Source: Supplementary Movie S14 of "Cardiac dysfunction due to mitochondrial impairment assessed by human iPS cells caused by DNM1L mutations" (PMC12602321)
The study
The authors made induced pluripotent stem (iPS) cells from two children with de novo DNM1L missense mutations (patient 1 p.Leu406Ser, patient 2 p.Thr586Lys) and a healthy control, and turned them into cardiomyocytes. DNM1L encodes Drp1, a protein of mitochondrial division. They examined mitochondria, calcium and beating.

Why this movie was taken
It is one of 15 movies of beating cardiomyocytes, apparently three cell lines each filmed before and after isoproterenol (0.03, 0.1, 0.3, 1.0 µM; 5 min per dose), a drug used to induce tachycardia. The file does not say which line or dose. If the order is control, patient 1, patient 2 with rising dose, this is patient 2 at 0.3 µM; this is unsure. Single-panel phase-contrast video, no fluorescent marker, 4× objective, SI8000 motion-imaging system; recordings were 10 s at 150 frames/s, but the playback rate of this file is not stated. Scale bar 200 µm; no clock.

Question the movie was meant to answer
How do the cardiomyocytes beat in this condition, in rate and in speed of contraction and relaxation, for comparison with the other lines and doses?

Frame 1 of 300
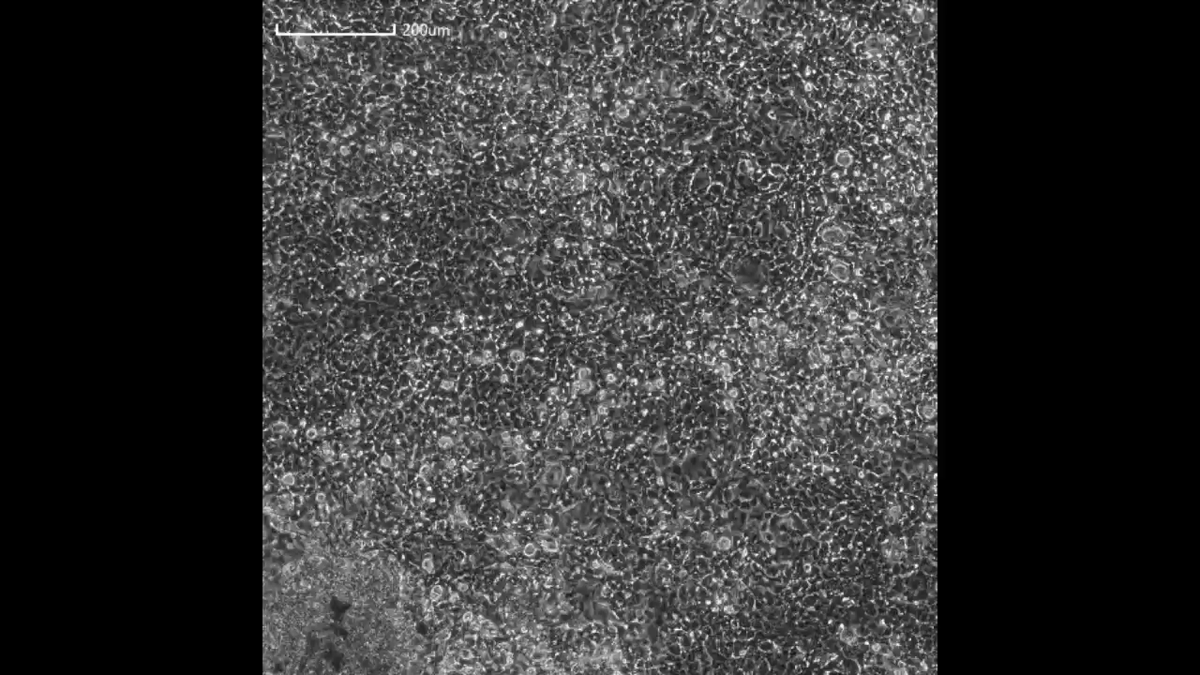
The cells are iPS-derived cardiomyocytes packed into a confluent sheet; phase contrast outlines their refractile borders but resolves neither sarcomeres nor mitochondria at this magnification. In such cultures, pacemaker-like cells typically depolarise spontaneously and gap junctions pass the action potential to neighbours. Calcium enters through L-type channels, triggers further release from the sarcoplasmic reticulum, and lets myosin pull on actin; SERCA and the sodium-calcium exchanger then clear it, and the cells relax. Myosin and SERCA both consume ATP, so contraction and relaxation both lean on mitochondria, whose division requires Drp1.

Isoproterenol, if present here, would activate β-adrenergic receptors, raising cAMP and PKA activity. That normally speeds pacemaking, calcium entry and calcium reuptake, so the test is whether cells with mutant Drp1 can meet the demand. Neither the line nor the dose is certain.

The sheet now looks continuous over most of the field, so a beat has a path for spreading from cell to cell. Scattered round, refractile bodies are probably loosely attached or dying cells, and a finer-grained patch in one corner may be a thicker or non-myocyte area. One still cannot show whether the cells are contracting or at rest; that needs displacement in later frames.

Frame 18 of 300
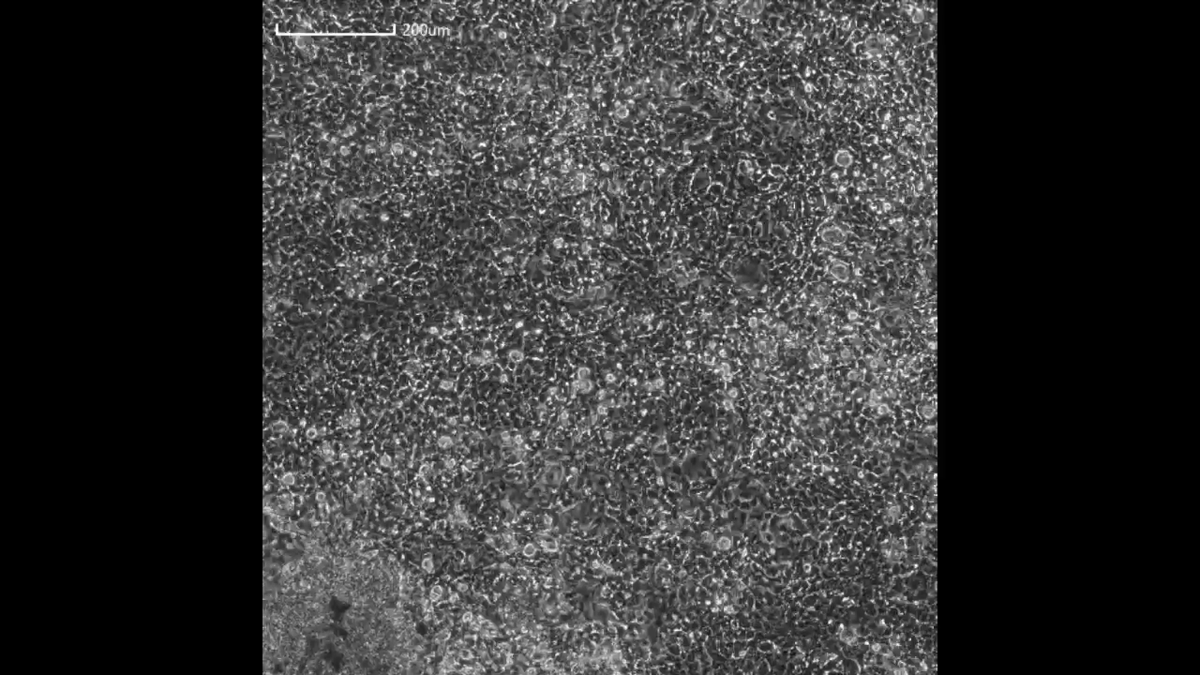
The cardiomyocytes rest through frame 17 and probably contract at frame 18. Cell borders and the round bodies lying on the sheet hold their places for seventeen frames, then shift within a single frame, by about 0.6 µm typically and just over a micron in the most mobile places. The corner patch moves as far as the rest. Part of this is a shared swing of about half a micron, but the larger part differs from place to place.

A sudden, uneven shift fits myosin shortening the cells after a calcium rise, with neighbours pulling on one another so that each point reports the net tension rather than its own force. Quiet before movement matches diastole, with calcium low while pacemaker-like cells drift toward threshold. Stage movement alone would carry everything together, so it is less likely, although it could add to the shared swing. Recoil to the starting positions would confirm a beat. With no complete cycle, neither rate nor relaxation speed can be judged, and nothing yet indicates a mutation or drug effect.

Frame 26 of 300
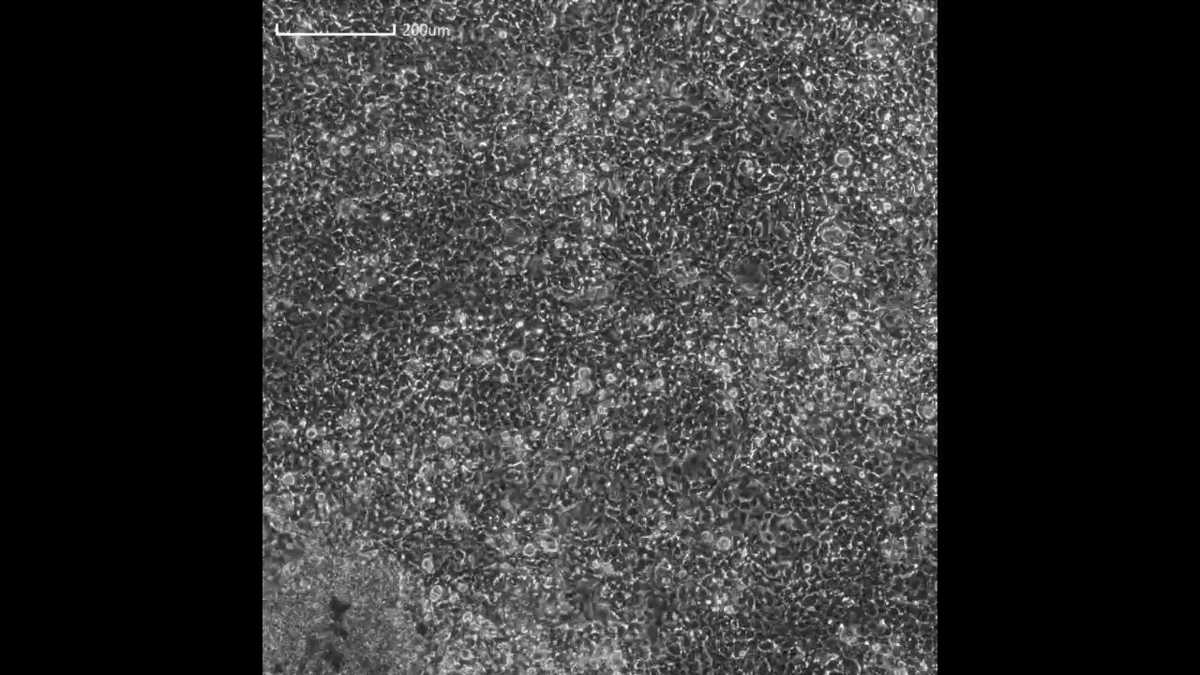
The cardiomyocytes are probably recoiling from the contraction at frame 18. Nothing moves until frame 22, because the recording repeats the same image; parts of the sheet then shift by up to about 1.4 µm, mostly against the direction they took at frame 18. The typical distance from the resting position falls from about 0.6 to 0.5 µm. Other parts, including the corner patch, are not updated at all, so their stillness says nothing about their cells.

Recoil would mean that calcium is being pumped back into the sarcoplasmic reticulum and out of the cells, cross-bridges are detaching, and stretched neighbours and the dish are pulling the cells back. As the return is still incomplete, some tension may remain, but repeated and patchily refreshed images make this cycle a poor guide to how fast the sheet relaxes.

How long the interval lasts is uncertain: eight frames span about 50 ms if every camera frame was kept, but about 270 ms if these 300 frames cover the full 10 s. Rate and relaxation speed remain unmeasured.

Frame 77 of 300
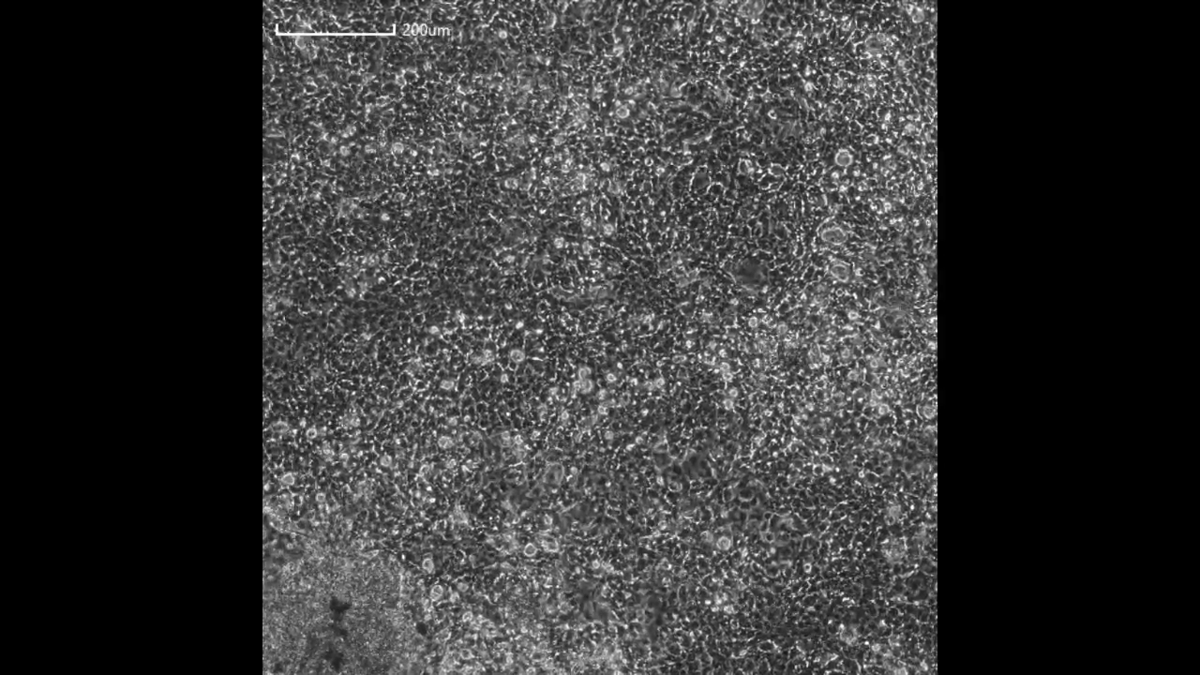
The cardiomyocytes are beating rhythmically. They contract at about frames 43 and 69, the second 26 frames after the first, which itself came 25 after the shift at frame 18. Borders and flattened cells move about 0.6 µm typically, and 1–2 µm in the most mobile places, then recoil within about 10 frames and rest until the next beat. At frame 77 they are late in recoil, about 0.3 µm from rest. The corner patch moves too.

Reversal and repetition make calcium-driven contraction far likelier than stage drift. Each beat has two bursts of movement, shortening at onset and faster recoil 5–6 frames later, as expected if calcium release sets off cross-bridge cycling and its reuptake then frees the cells to be pulled back.

The period also helps with the clock. If every camera frame was kept, it would mean over 350 beats per minute, implausibly fast for these cells. If 300 frames span 10 s, it means about 71 per minute, so real-time playback is likelier. That rate alone cannot reveal isoproterenol or a Drp1 defect without the matching baseline. The sheet keeps its arrangement, so beating causes no visible lasting remodelling.

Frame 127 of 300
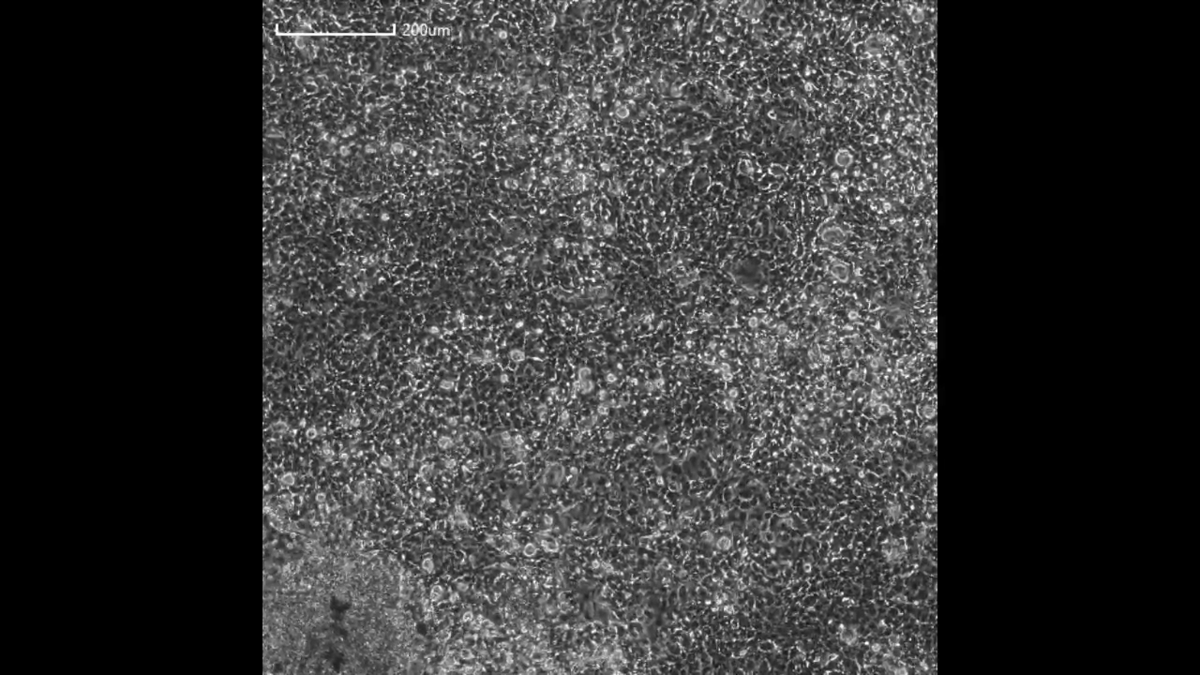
The cardiomyocytes make two more full beats, contracting at about frames 94 and 119, and at frame 127 they are finishing recoil, about 0.3 µm from rest. The intervals, 25 frames each, hold the rate at about 71 per minute if playback is real-time. Between beats, from about frame 105 to 118, they lie still.

Recoil does not simply retrace the contraction. One region about 300 µm across, in the sheet between the centre and one edge, moves about a micron one way at onset, then passes its resting position to lie more than a micron on the other side before settling. Probably its cells relax earlier than their neighbours, which still have calcium and cross-bridge tension and pull them across.

The corner patch moves as much as the rest, but it widens by about 1% in area as the sheet contracts. Its cells are therefore probably stretched by stronger neighbours, either because they are not myocytes or because they contract less. No run-down is evident, but this is too short to test mitochondrial reserve, and isoproterenol, if present, was given for minutes before filming.

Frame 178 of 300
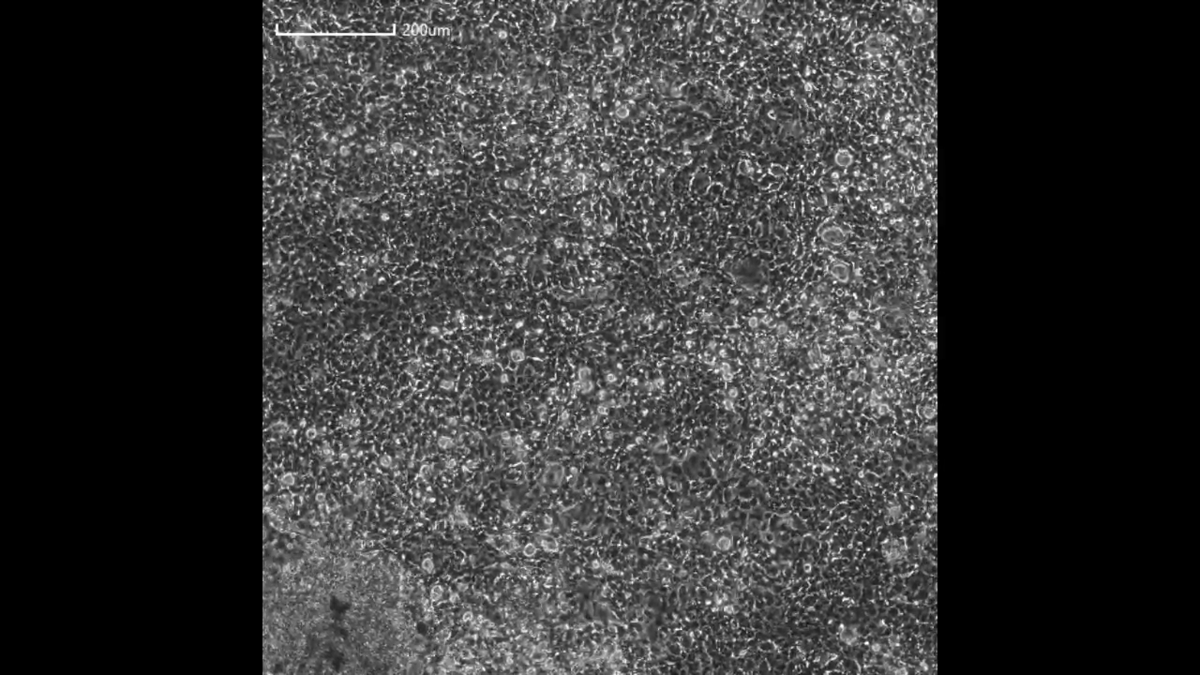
The cardiomyocytes beat twice more, contracting at about frames 144 and 170, and at frame 178 they are again late in recoil, about 0.2 µm from rest. After the first of these beats they lie almost still from about frame 155 to 169. By frame 172 borders and round bodies have shifted about 0.6 µm, and by frame 175 the same cells are moving in a different pattern as recoil reaches its fastest.

Motion occupies about 10 frames of each 25, so the cells spend more than half of the cycle at rest, or 0.5 s at real-time playback. That leaves time for SERCA and the sodium-calcium exchanger to clear calcium before the pacemaker fires again, although stillness cannot show how low calcium falls: residual tension in an attached sheet would look the same.

The sheet is still confluent and its round bodies are attached, so these beats leave no visible lasting shortening, detachment or tear. The distance moved and the interval are nearly unchanged from the previous beats, which gives no sign of fatigue over this short time. A Drp1 or isoproterenol effect cannot be read without comparison.

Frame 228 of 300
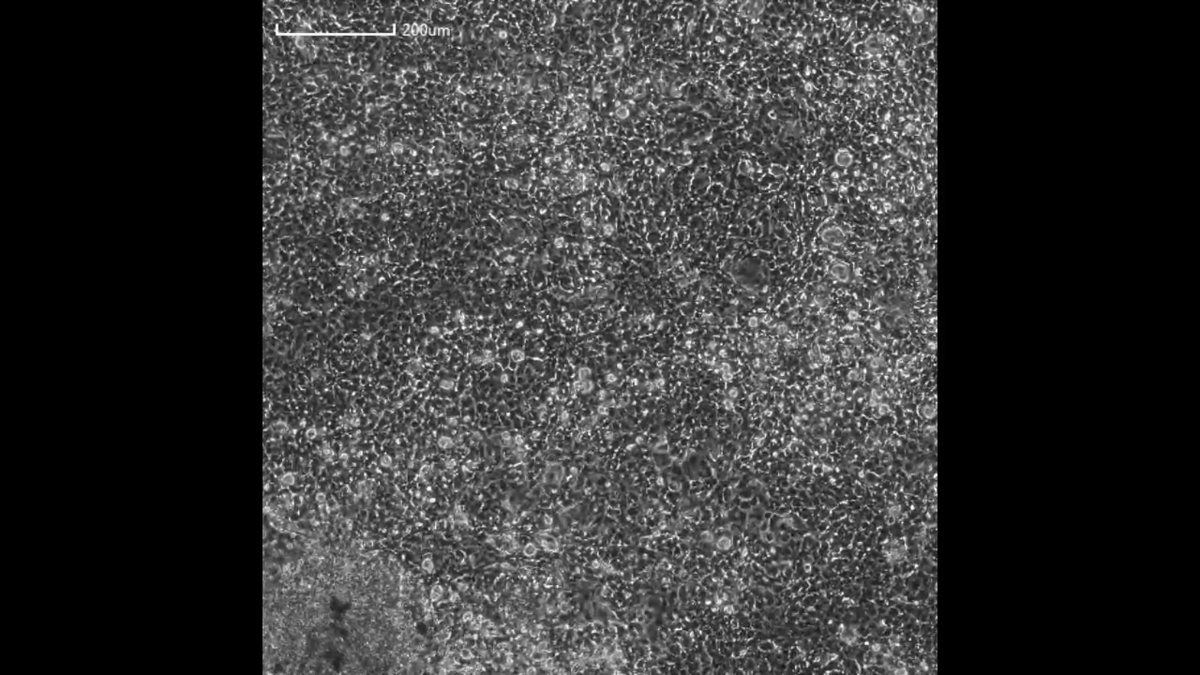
The cardiomyocytes contract at about frames 195 and 220, still 25 frames apart, and at frame 228 they are late in recoil, about 0.3 µm from rest. The end of the earlier recoil is visible at frame 203. The cells then rest from about frame 205 to 219 before the next contraction displaces borders by about 0.6 µm.

The onset is abrupt across the sheet: most areas reach their fastest movement in the first frame and nearly all within the next. In other iPS-derived sheets excitation travels at about 0.2 m/s [PMC7511828], so it would cross this field in about 6 ms, much less than one frame at real-time playback. Synchrony therefore fits gap-junction coupling but cannot show the direction of spread or where the pacemaker lies.

Return to the same positions after each beat shows that the cells regain a similar resting length. It does not prove full relaxation: if slow SERCA uptake or ATP shortage left some calcium and cross-bridge tension in every diastole, the sheet would look equally stable. No progressive failure is visible.

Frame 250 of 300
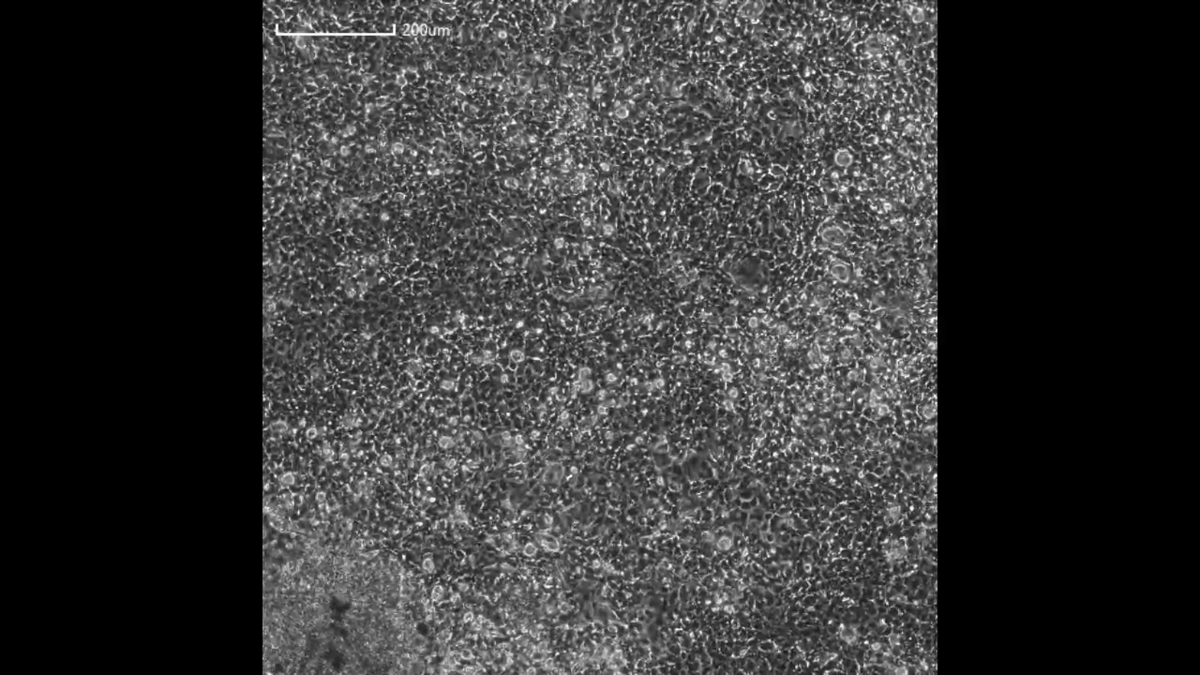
The cardiomyocytes finish recoil by about frame 230, rest until frame 244 and contract at frames 245–246, so at frame 250 they are still shortened and recoil is beginning. Borders and round bodies then lie about 0.6 µm from rest, and the corner patch is displaced at least as far. Calcium is probably already falling, with enough cross-bridges still attached to hold the cells away from their resting positions.

The onset follows the previous one by 25–26 frames, again about 71 beats per minute at real-time playback. Movement is slowest three or four frames after onset, about 0.1 s, when shortening has ended and recoil has not yet gathered speed. That pause is the nearest thing here to peak contraction.

I should qualify the comparisons at frames 77, 127, 178 and 228: each fell 8 frames after an onset, in late recoil, so their agreement shows that the beats are alike but says little about the resting sheet. The intervals between onsets are the better evidence for regularity.

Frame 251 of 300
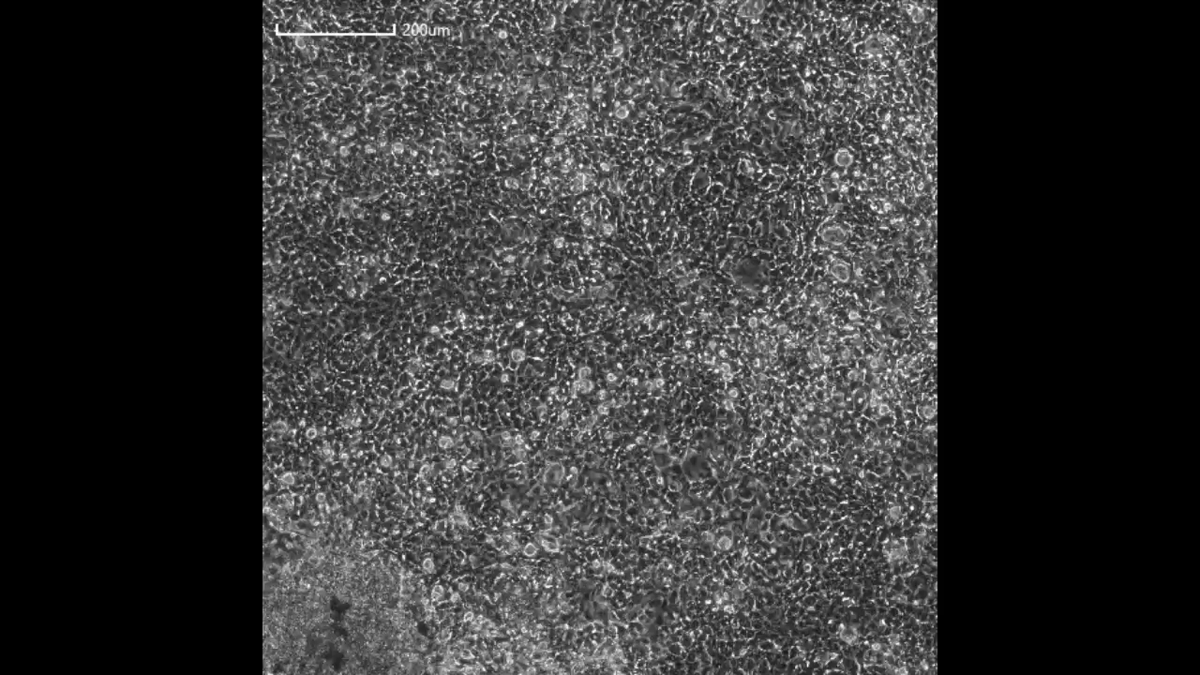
The cardiomyocytes are in fast recoil. In this single step, about 33 ms if playback is real-time, borders and round bodies move about half a micron, much as they did at the matching point of the previous beat and in nearly the same local directions. The corner patch moves by a similar amount. Recoil this quick fits calcium falling far enough for many cross-bridges to let go together, so that stretched neighbours and the elastic attachment to the dish return the cells.

The fine border pattern also sharpens across the whole field at once. That is probably an image refresh, as it outlasts the movement and affects every area alike; it is not a change in the cells. It falls on top of real motion here and does not explain the cycle, since the earlier beats recoiled without any such sharpening.

The average speed of this step, roughly 16 µm/s, is a lower limit for the peak, because a movement lasting a few frames is sampled only every 33 ms and the refresh may add a little.

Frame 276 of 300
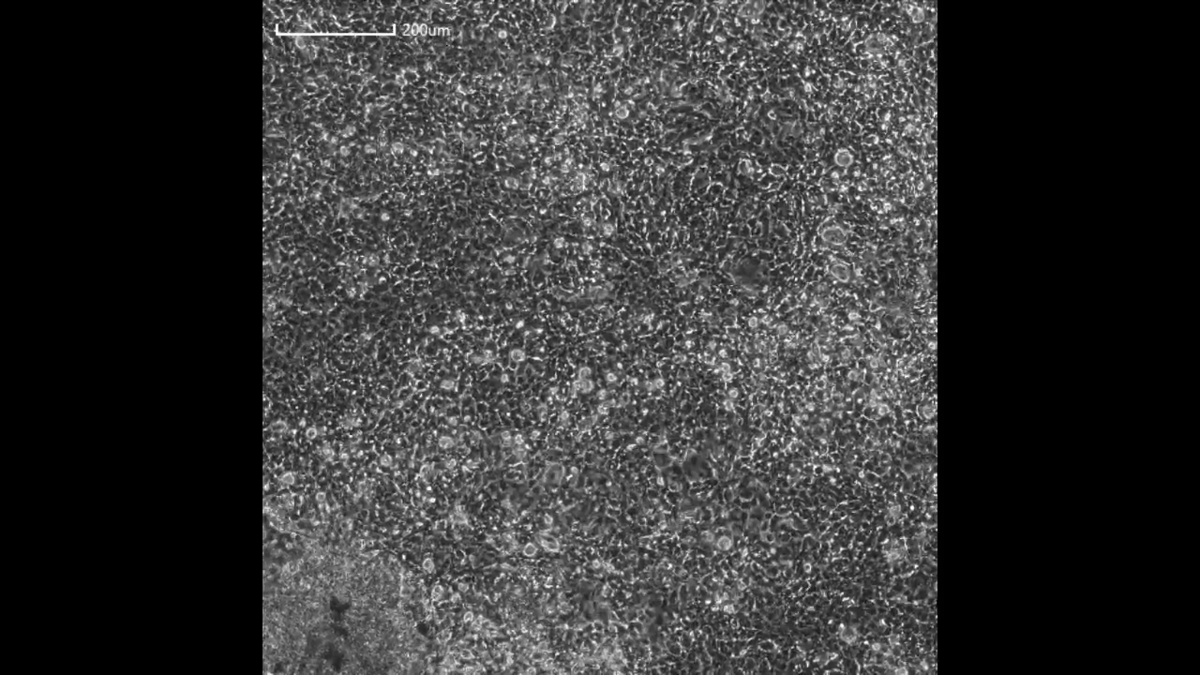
The cardiomyocytes complete their recoil by about frame 255, rest until frame 270 and contract again at frame 271; by frame 276 recoil has begun. At frame 276 they lie about 0.6 µm from their resting positions, and the direction of displacement has already turned away from the one taken at onset.

The new onset comes 25–26 frames after the last, which keeps the rate near 71 per minute at real-time playback. The still period, about 15 frames or 0.5 s, is when the cells are probably in diastole, with calcium low and few cross-bridges attached, while pacemaker-like cells drift back to threshold. Its length has been nearly constant from beat to beat, so the pacemaker is steady over these seconds.

The change of direction before the cells return to rest supports uneven relaxation: some areas let go first and are pulled by neighbours that are still contracted. The same local pattern returns beat after beat, which suggests lasting differences in attachment, cell type or calcium clearance between areas rather than chance. A Drp1 or isoproterenol effect cannot be inferred from this alone.

